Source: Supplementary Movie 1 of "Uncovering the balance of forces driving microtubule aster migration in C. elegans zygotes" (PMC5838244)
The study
The authors track pronuclei and centrosomes in living one-cell C. elegans embryos, with and without selected pools of the motor dynein, to work out the forces and drag acting on microtubule asters (radial arrays of microtubules growing from the centrosomes).

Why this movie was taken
It is the reference recording of a control embryo expressing GFP::TAC-1, which marks centrosomes, without RNAi or mutation. Single panel: a single-plane DIC image (grey) with tracking marks drawn on top. Blue circle: female (oocyte) pronucleus; red circle: male (sperm) pronucleus; black crosses: their centres; two green dots (light and dark): centrosomes, tracked from GFP fluorescence and projected in z (the supplement's text calls these dots blue and red). Circles and crosses are not drawn in every frame. Future anterior is left, posterior right. Image stacks (7 planes, 1.5 µm apart) were taken every 6 s at about 24 °C; the printed clock runs from -168 s to 150 s, relative to a reference event chosen by the authors. Scale bar 10 µm.

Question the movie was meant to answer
How do the two pronuclei and the centrosomes move in a normal one-cell embryo, where, and how does their speed change over time?

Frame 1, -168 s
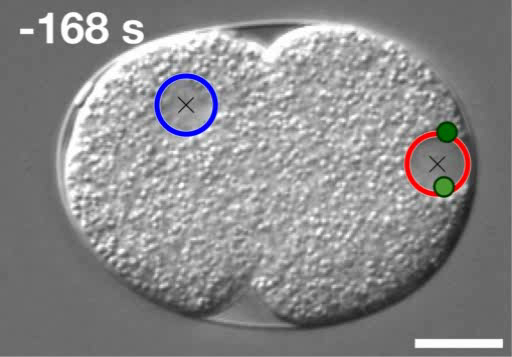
The one-cell *C. elegans* embryo is preparing to bring its two parental genomes together. The sperm supplied the male pronucleus and the centrioles; the resulting two centrosomes, marked by GFP::TAC-1, nucleate microtubule asters. In this zygote, other work shows that dynein on the female nuclear envelope walks toward microtubule minus ends at the centrosomes, drawing that pronucleus posteriorly. After meeting, the joined pronuclei and centrosomes normally move to the cell centre and rotate onto the long axis. Dynein at the cortex and on cytoplasmic organelles can also pull on asters, against viscous drag. Tracking speed against position in this unperturbed embryo gives the baseline for separating these contributions.

Here the pronuclei are still apart, their centres about 29 µm from each other in a cell about 46 µm long. The male pronucleus lies almost against the posterior cortex, its centrosomes already on opposite sides and aligned across the long axis. The female pronucleus sits off-axis in the anterior half, well clear of the anterior tip, so it has probably begun migrating. Actomyosin contractility is high: a deep pseudocleavage furrow indents both sides near mid-length, typical of late polarity establishment. Yolk granules crowd the cytoplasm, which the pronuclei must move through.

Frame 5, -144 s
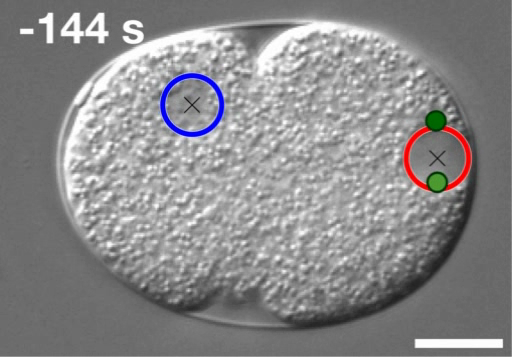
The two asters are starting to shift toward the cell interior before the male pronucleus itself advances. Both centrosomes move anteriorly by roughly 1 µm, from slightly behind the male pronucleus's centre to level with it, while that centre gains nothing along the axis and drifts less than 1 µm sideways. The centrosomes are therefore repositioning around the envelope, not just being carried with the nucleus. Dynein on the envelope or organelles, or microtubules pushing off the nearby posterior cortex, could do this; the frames cannot distinguish them.

The cytoplasm is streaming. Granules between the pronuclei drift posteriorly at nearly 5 µm/min, while those under the cortex on the side away from the female drift anteriorly, unevenly, at 2-3 µm/min on average. In other zygotes, anterior-directed actomyosin contraction drives such a counterflow (PMC4966953). The female pronucleus creeps posteriorly about 0.7 µm net in 24 s (under 2 µm/min), advancing first and then slipping back slightly, and the granules around her do the same more slowly. Flow therefore probably carries part of her motion, and dynein pulling across the remaining 28-29 µm need not yet be strong.

The actomyosin cortex is still remodelling: one side of the pseudocleavage furrow deepens, the other broadens and grows shallower, and both shift slightly anteriorly, in step with the cortical flow.

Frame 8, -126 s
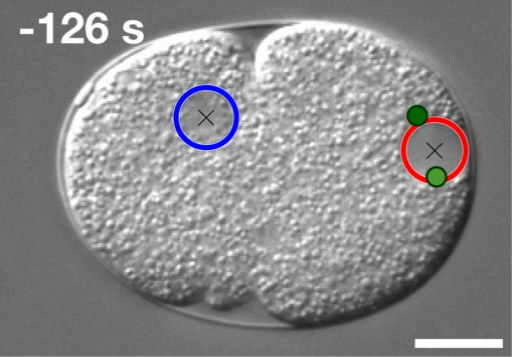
The female pronucleus now migrates steadily, moving about 2 µm in 18 s (roughly 7 µm/min against under 2 before) without stalling. The granules around her drift posteriorly at only about 1 µm/min, although cytoplasm farther ahead streams at 4-5, so local flow alone does not carry her this fast. Dynein on her envelope has probably engaged more astral microtubules, although more than 26 µm still separates the pronuclei, so reach alone cannot explain the earlier slowness. Her path angles about as much toward the long axis as toward the posterior, steeper than a straight line to the centrosomes. The granules around her show no matching drift toward the axis, so neither cytoplasmic flow nor displacement by the deepening pseudocleavage furrow beside her readily explains it.

The centrosome on the female pronucleus's side of the cell moves about 2 µm anteriorly, accelerating, while its partner makes no net axial progress, tilting the pair by nearly 20°. The male pronucleus advances only about 0.3 µm and drifts sideways, so the leading centrosome is still shifting around the envelope rather than being carried with it. A mutual dynein pull through shared microtubules would fit, but unequal cortical or organelle-based forces could also produce the tilt.

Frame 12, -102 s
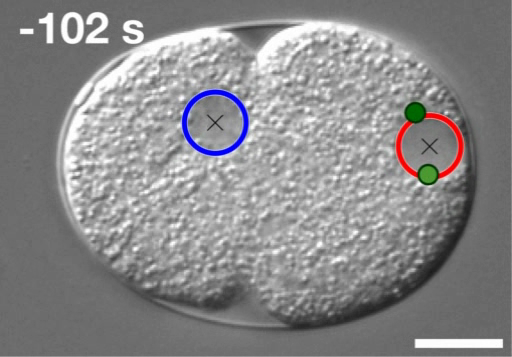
The male pronucleus and its centrosomes are now starting to leave the posterior cortex together. The pronucleus advances about 0.6 µm anteriorly, mostly in the last 12 s. The centrosome that had lagged gains nearly 1 µm and its partner only about 0.3 µm, so the tilt of the pair eases from about 17° to 12°. This catch-up suggests the earlier imbalance of forces on the two asters was temporary. Dynein pulling along both asters, or microtubules pushing off the posterior cortex, would fit.

The female pronucleus gains only about 1 µm along the axis in 24 s: it pauses, advances at 6–7 µm/min for about 12 s, then stalls or slips back slightly. The earlier "steady" migration was therefore not sustained, and dynein engagement probably remains intermittent at 24–25 µm separation, though the smallest steps approach tracking error.

The pseudocleavage furrow beside the female pronucleus opens and becomes shallower, while the opposite side's folds merge into one cleft. Contractility is being redistributed, so the furrow is unlikely to be driving the female's advance now.

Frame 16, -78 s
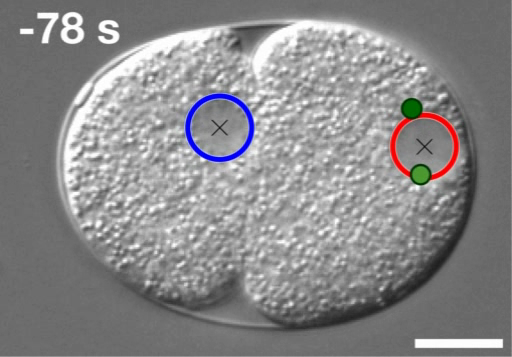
The male pronucleus and its asters keep edging off the posterior cortex, while the female pronucleus still migrates in fits and starts. The female slips about 0.4 µm anteriorly over the first 12 s, then advances nearly 1 µm in the next 12 s (about 5 µm/min). The slip coincides with an anterior shift of the furrow's posterior lip beside it, so cortical or cytoplasmic flow may have carried it back until dynein pulling regained the upper hand. The pronuclei remain about 23 µm apart.

The male pronucleus gains about 0.6 µm axially and swings a similar distance sideways before returning. The lagging centrosome gains about 0.8 µm and its partner 0.4 µm, so the pair's tilt falls further, to about 7°. The partner ends slightly farther from the male's centre, suggesting that forces on its aster partly act independently of the nucleus.

The furrow beside the female narrows and steepens again, so its earlier opening was temporary; opposite, the cleft also tightens. Cortical contractility therefore remains high.

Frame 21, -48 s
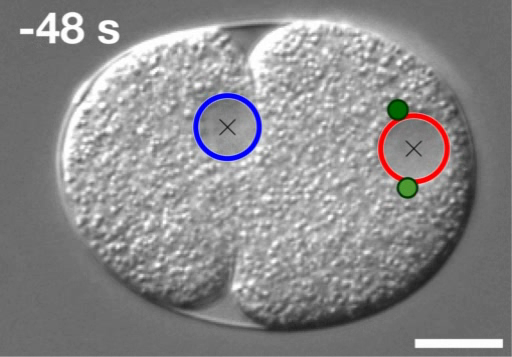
The male pronucleus and its asters are picking up speed away from the posterior cortex. The pronucleus gains about 1.2 µm in 30 s, nearly half of it in the last 6 s (about 5 µm/min), while granules just ahead of it drift the opposite way at 1-2 µm/min, so this complex is driven through the cytoplasm rather than carried by it. Each centrosome advances about 1.5 µm, but in alternating surges: the one farther from the female jumps just over 1 µm, briefly reversing the pair's tilt, then its partner jumps by a similar amount and restores it to about 7°. Forces on the two asters therefore seem to fluctuate separately, probably as dynein engages and releases. The centrosomes' projected spacing widens from about 7.6 to 9 µm, either through separation or through one rolling toward the focal plane, since these positions are projected in z.

The female pronucleus gains about 0.9 µm overall, so the centres are now about 21 µm apart. Both furrows shift anteriorly by 0.5-1 µm as it noses past one of them, but it lies in the interior counterflow, not the cortical flow: granules around it drift posteriorly at about 1.7 µm/min, close to its own average, while those under the cortex on the opposite side move anteriorly at about 5. Most of this advance could therefore be passive. Only its last step, at over 4 µm/min, clearly outruns the local cytoplasm. Simultaneous late steps would suit mutual dynein pulling, but one such step is weak evidence.

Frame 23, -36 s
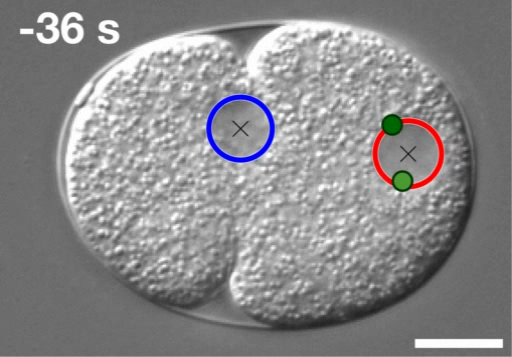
The female pronucleus now makes a sustained run, advancing about 0.75 µm in each 6 s step (roughly 7 µm/min). Dynein on its envelope is probably more persistently engaged as the gap closes to about 19 µm, although earlier runs at this speed stalled. The male pronucleus keeps leaving the cortex more slowly, gaining about 0.6 µm anteriorly while drifting a similar distance toward the long axis.

The centrosomes advance axially with it, but their projected spacing drops from about 9 to 6.5 µm. The one on the female's side moves inward first, then both converge. Because they are normally held on the envelope, true approach by 2.5 µm in 12 s is unlikely. The pair may be rolling out of the focal plane around the nucleus, but at a fixed 9 µm separation that would need a tilt of about 45° within two steps. The marks carry no depth, so scatter in locating the centrosomes could explain part of it and of the earlier widening.

The furrow beside the female becomes shallower while the opposite cleft persists. Local relaxation may ease her passage, but earlier openings there were temporary.

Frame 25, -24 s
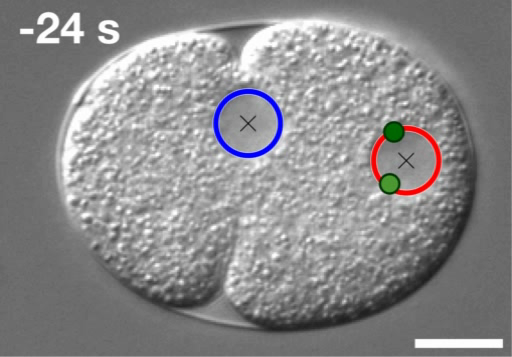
The female pronucleus's run breaks: it gains only about 0.2 µm in the first 6 s, then resumes at 6-7 µm/min, so dynein engagement still looks intermittent with the pronuclei just over 18 µm apart. In that second step it also moves about 0.5 µm off-axis, toward the furrow tip and away from the centrosomes. Pulling along astral microtubules alone would not predict that; the opposite cleft, now cutting more sharply inward, may be displacing cytoplasm and carrying the nucleus sideways. Both furrows shift anteriorly by 0.6-0.8 µm, so cortical flow continues.

The male pronucleus mainly moves toward the long axis (about 0.8 µm, against 0.3 µm anteriorly). Its centrosomes' projected spacing springs from 6.5 to 8.3 µm, then falls to 5.9 µm. Changes this large and quick are hard to reconcile with true separation on the envelope; rolling around the nucleus or scatter in the projected positions could produce them. The centrosome farther from the female surges about 1.3 µm anteriorly in the last 6 s, reversing the tilt and leaving both well ahead of the male's centre. Unequal, fluctuating pulls are probably turning the pair toward the anterior face of the nucleus.

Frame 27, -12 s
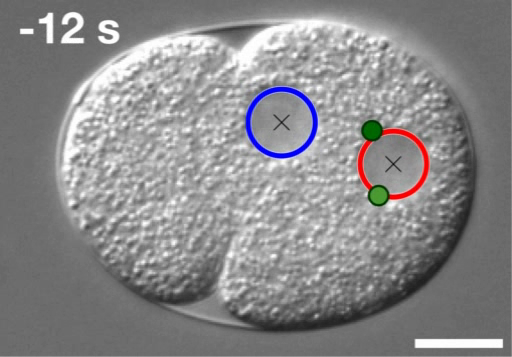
The female pronucleus has entered its fast phase, covering about 3.8 µm in 12 s: roughly 15 µm/min in the first step and 23 in the second, against bursts of about 7 before. With its centre about 10 µm from the nearer centrosome, more and denser astral microtubules probably reach its envelope, so dynein engagement rises as the gap closes. Its sideways drift has stopped, and it now heads almost straight at that centrosome, as such pulling predicts. The furrow beside it also grows shallower as it passes, so reduced obstruction may contribute.

The male pronucleus also accelerates, gaining about 1.5 µm anteriorly; the centres are now about 13.5 µm apart. The nearer centrosome advances steadily by about 2.5 µm, while its partner stalls and then gains about 1.3 µm, so the tilt reverses again. The centrosome facing the approaching female leading fits a mutual pull, with the reaction drawing the male complex anteriorly, although organelle-based dynein could add to it.

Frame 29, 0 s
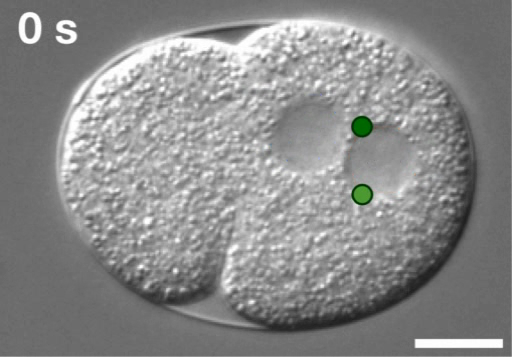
The two pronuclei are on the verge of meeting, with only a thin strip of granular cytoplasm between them and centres about 9 µm apart. The female pronucleus still advances about 1.8 µm per 6 s step (roughly 18 µm/min, the last step judged from DIC without a tracking mark), somewhat below its earlier peak. Its path now bends toward the long axis and the midpoint between the centrosomes, rather than the nearer one alone, so both asters are probably pulling through dynein on its envelope.

The farther centrosome first surges about 1.6 µm anteriorly, against 0.8 µm for its partner, cancelling the tilt. Both then slow to 0.3–0.4 µm per step, and the male pronucleus slows similarly after gaining about 1 µm. As the female draws alongside the asters, envelope pulling should act increasingly sideways, giving less forward reaction; tighter crowding could add drag. Their spacing stays near 7.7 µm, with the nearer centrosome at the closing gap.

The furrow the female has passed keeps relaxing, while the opposite cleft persists.

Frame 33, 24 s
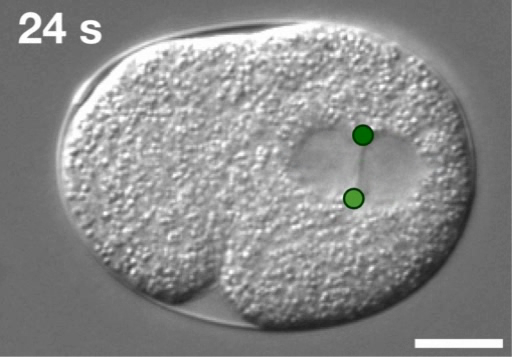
The pronuclei have met, and the female is now being seated squarely between the two asters. Her approach ends abruptly: after a step of nearly 2 µm she touches the male envelope by 6 s and the granular strip between them is gone. She then swings toward the long axis (about 2 µm overall) around the male. The contact broadens into a flat boundary that turns from oblique to nearly perpendicular to the axis, with a centrosome at each end. Dynein on her envelope pulling along both asters would favour this symmetric position.

The centrosomes pause axially: one makes no net gain and its partner moves about 0.9 µm anteriorly. Their spacing dips to about 6.4 µm and recovers to 7.2 µm, probably through rolling. The male shifts roughly 1 µm posteriorly, perhaps pushed back as the female is drawn against him. Centration has therefore not resumed.

The furrow she passed has flattened and the opposite cleft is becoming shallower, so pseudocleavage contractility is subsiding.

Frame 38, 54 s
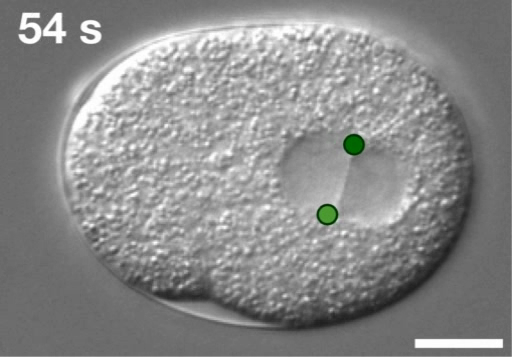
The joined pronuclei and their centrosomes are starting to turn, and centration is probably resuming. The centrosome on the persisting cleft's side moves about 3 µm anteriorly, in surges that reach about 10 µm/min in the last 6 s, while its partner gains only about 1 µm. The centrosome axis therefore tilts from about 8° to 20°. The pronuclear boundary tilts with it and the male swings off-axis, so the whole complex is rotating, in a sense that could become alignment with the long axis. Stronger net dynein pulling on one aster, from organelles or anterior cortex, would fit, but earlier tilts reversed. Projected spacing widens to about 8.5 µm.

The female's anterior edge makes little headway until a final advance of about 1 µm, so translation is only beginning. A small focus or embryo shift around 48 s may contribute to the sideways displacement.

The cleft shrinks to a shallow notch as the cell rounds out, so pseudocleavage contractility is relaxing just as the complex begins to move.

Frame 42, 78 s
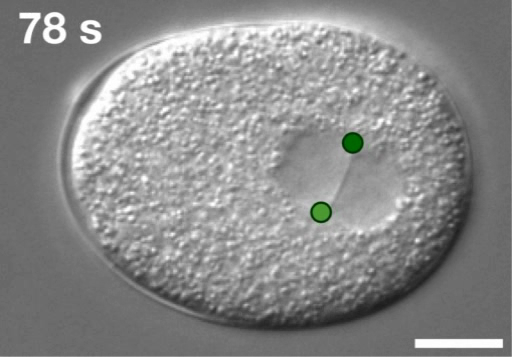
The joined pronuclei keep turning toward the long axis and begin to creep anteriorly, but neither motion is smooth. Both centrosomes first slip posteriorly, the leading one by about 0.8 µm, so the pair's tilt drops from about 20° to 16°. The leader then recovers and surges about 1 µm between 66 and 72 s (roughly 10 µm/min), raising the tilt to nearly 27° before it eases to about 25°. Projected spacing stays near 8.6 µm and the pronuclear boundary tilts too, so the whole complex is rotating in plane, probably under fluctuating, unequal dynein pulls on the two asters. The female's anterior edge holds still until about 66 s, then advances roughly 1 µm, so sustained centration was not yet under way at 54 s.

The last pseudocleavage cleft disappears as the cortex relaxes. As that side refills, the anterior cell surface draws slightly away from the eggshell, probably because the cell is rounding up at roughly constant volume. The resulting cytoplasmic flow could contribute to the early posterior slip.

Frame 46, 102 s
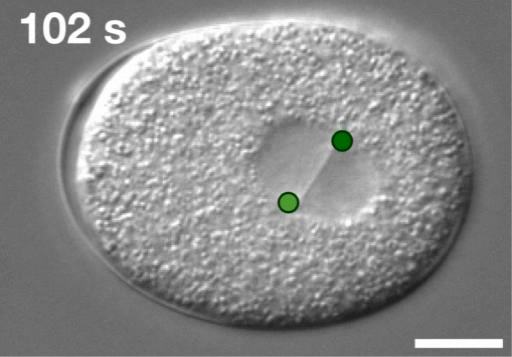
The joined pronuclei are now in sustained centration, still turning toward the long axis. The midpoint between the centrosomes advances about 2.5 µm in 24 s (roughly 6 µm/min), peaking near 10 µm/min between 90 and 96 s, when the female's anterior edge also jumps forward. It remains about 4-5 µm posterior of mid-cell.

The leading centrosome advances 0.7-1 µm in every step, whereas its partner stalls, gains about 2 µm by 96 s, then slips back about 0.6 µm. Rotation and translation therefore partly alternate: tilt rises from about 25° to 32°, eases slightly while both asters advance, then reaches about 41° as they move oppositely. The boundary tilts too, so the whole complex turns. Organelle-based dynein probably pulls the leading aster steadily along its longer anterior microtubules; fluctuating posterior cortical pulls could explain its partner's slip. Projected spacing widens only to about 9.3 µm.

The anterior cell surface retracts another 0.8 µm or so from the eggshell while the complex moves toward it, so bulk cell displacement cannot explain centration.

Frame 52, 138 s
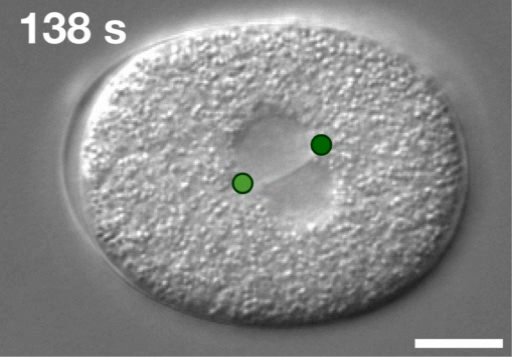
The joined pronuclei have almost reached the cell centre and turned most of the way onto the long axis, which sets up the spindle. The midpoint between the centrosomes advances about 3.7 µm in 36 s (roughly 6 µm/min), to within about 1 µm of mid-cell, with no sustained slowing.

The leading centrosome gains about 5 µm, its partner just over 2. The partner surges about 2 µm anteriorly by 114 s, cutting the tilt from about 42° to 30°. It then slips back 1 µm as the leader jumps 1.6 µm, bringing the tilt to nearly 50°. The boundary swings too, so unequal, fluctuating dynein pulls probably rock the whole complex. In the last 6 s the leader moves anteriorly and toward the axis and its partner moves inward, raising the tilt from about 52° to 64°. Such turning fits stronger pulling along longer axial microtubules, though cortical pulling could contribute.

Spacing reaches only about 9.9 µm and the pronuclear boundary persists, so spindle elongation has not begun.

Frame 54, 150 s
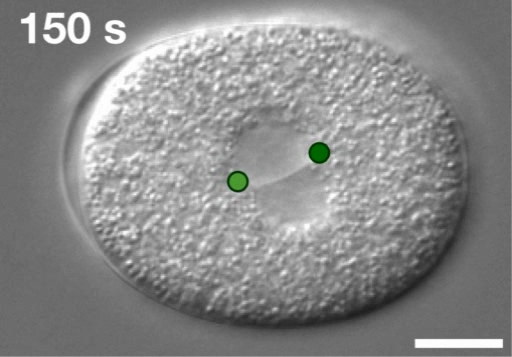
The joined pronuclei and their centrosomes are slowing as they near the cell centre, and rotation onto the long axis is almost finished. The centrosome midpoint gains only about 0.4 µm in 12 s (roughly 2 µm/min, against 6 before) and lies about 0.5 µm from mid-cell. The female's anterior edge barely advances. If dynein on organelles pulls harder on longer microtubules, forward and backward pulls should nearly balance here. That fits, but two steps cannot rule out another temporary stall.

Turning also decelerates. The leader gains about 0.5 µm anteriorly in the first step while its partner moves about 0.6 µm inward and slips slightly backward, raising the tilt from about 64° to 69°. The leader then almost stops as its partner gains 0.4 µm, ending near 71°, about 20° short of full alignment. Opposing asters still seem to be pulled unequally.

Spacing stays near 10 µm and the pronuclear boundary remains visible, so the recording ends with no sign of spindle elongation.

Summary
Centrosomes brought by the sperm organise microtubule asters; in this zygote, other work shows that dynein pulls the female pronucleus toward them and helps move the joined complex to the cell centre. From -168 to about -48 s, the female advanced in fits and starts while the male slowly left the posterior cortex. Meanwhile the cytoplasm streamed: granules under the cortex moved anteriorly and those between the pronuclei posteriorly, at up to about 5 µm/min, fading by about -24 s. Flow around the female averaged half her speed, so it may account for part of her slow advance; the male moved against it. The centrosomes moved from slightly behind his centre to its anterior side. The female then accelerated sharply from about -24 s, far outrunning the local cytoplasm, as expected if more microtubules reached her envelope. The pronuclei touched by 6 s (the authors' time 0 marks meeting), and she settled between the asters. Centration nearly paused for about 24 s, then crept forward with a slip after 54 s while the complex began turning. It was sustained from about 66 to 138 s and slowed near mid-cell, with the centrosome axis about 20° short of full alignment at 150 s. Pseudocleavage furrows shifted anteriorly and relaxed meanwhile. The movie fits dynein pulling on envelope and organelles but does not test it.

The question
The female travelled posteriorly at about 2.5 µm/min on average (-168 to -78 s), with bursts near 7, then peaked near 23 µm/min at -12 s. The male moved anteriorly at about 1 µm/min, then about 3 µm/min (-78 to -12 s). They met about 70% of the way along the cell from the anterior. The centrosome midpoint then gained about 0.4 µm by 24 s and 1.8 µm by 48 s, and about 7 µm more from 54 to 150 s, mostly near 6 µm/min, slowing to about 2 within 1 µm of mid-cell. The movie answers the question clearly for this embryo's movements until meeting (-168, -78, -12 s) and for the centrosomes throughout (54, 150 s), apart from depth. It answers only partly afterwards for the pronuclei, which are no longer marked, and for normal embryos generally, being one recording.

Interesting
Both pronuclei grow before meeting: the tracked diameter rises from about 7 to nearly 8 µm between -168 and -12 s, most in the female; the paper's G-alpha-depleted embryo (Supplementary Movie 3) shows similar growth. Nuclear import probably drives this, adding drag but also envelope area for dynein. I am fairly confident of the growth, less of its size. Volumetric imaging of a labelled envelope, with import slowed, would test its effect on speed.

The centrosomes advance about 8 µm to the male's 5 µm by -12 s, and their spacing fluctuates about three times more than in Movie 3, whose complex also centres without the early pause (nearly 5 µm by 48 s). Cortical pulling, which opposes centration in other work (PMC7072840), may jostle the asters and hold them back here; noisier tracking could also explain the fluctuation. Confidence is moderate to low, with one embryo each. Fast three-dimensional tracking of many embryos, with envelope, organelle or cortical dynein reduced separately, could test this.

The furrow the female passes flattens by about 24 s, while the opposite one remains a notch at 54 s. Her passage or the nearby asters may weaken local contractility, or the cortex may simply be uneven. My confidence in a causal link is low. Myosin imaging across many embryos, including ones with displaced pronuclei, could separate these.

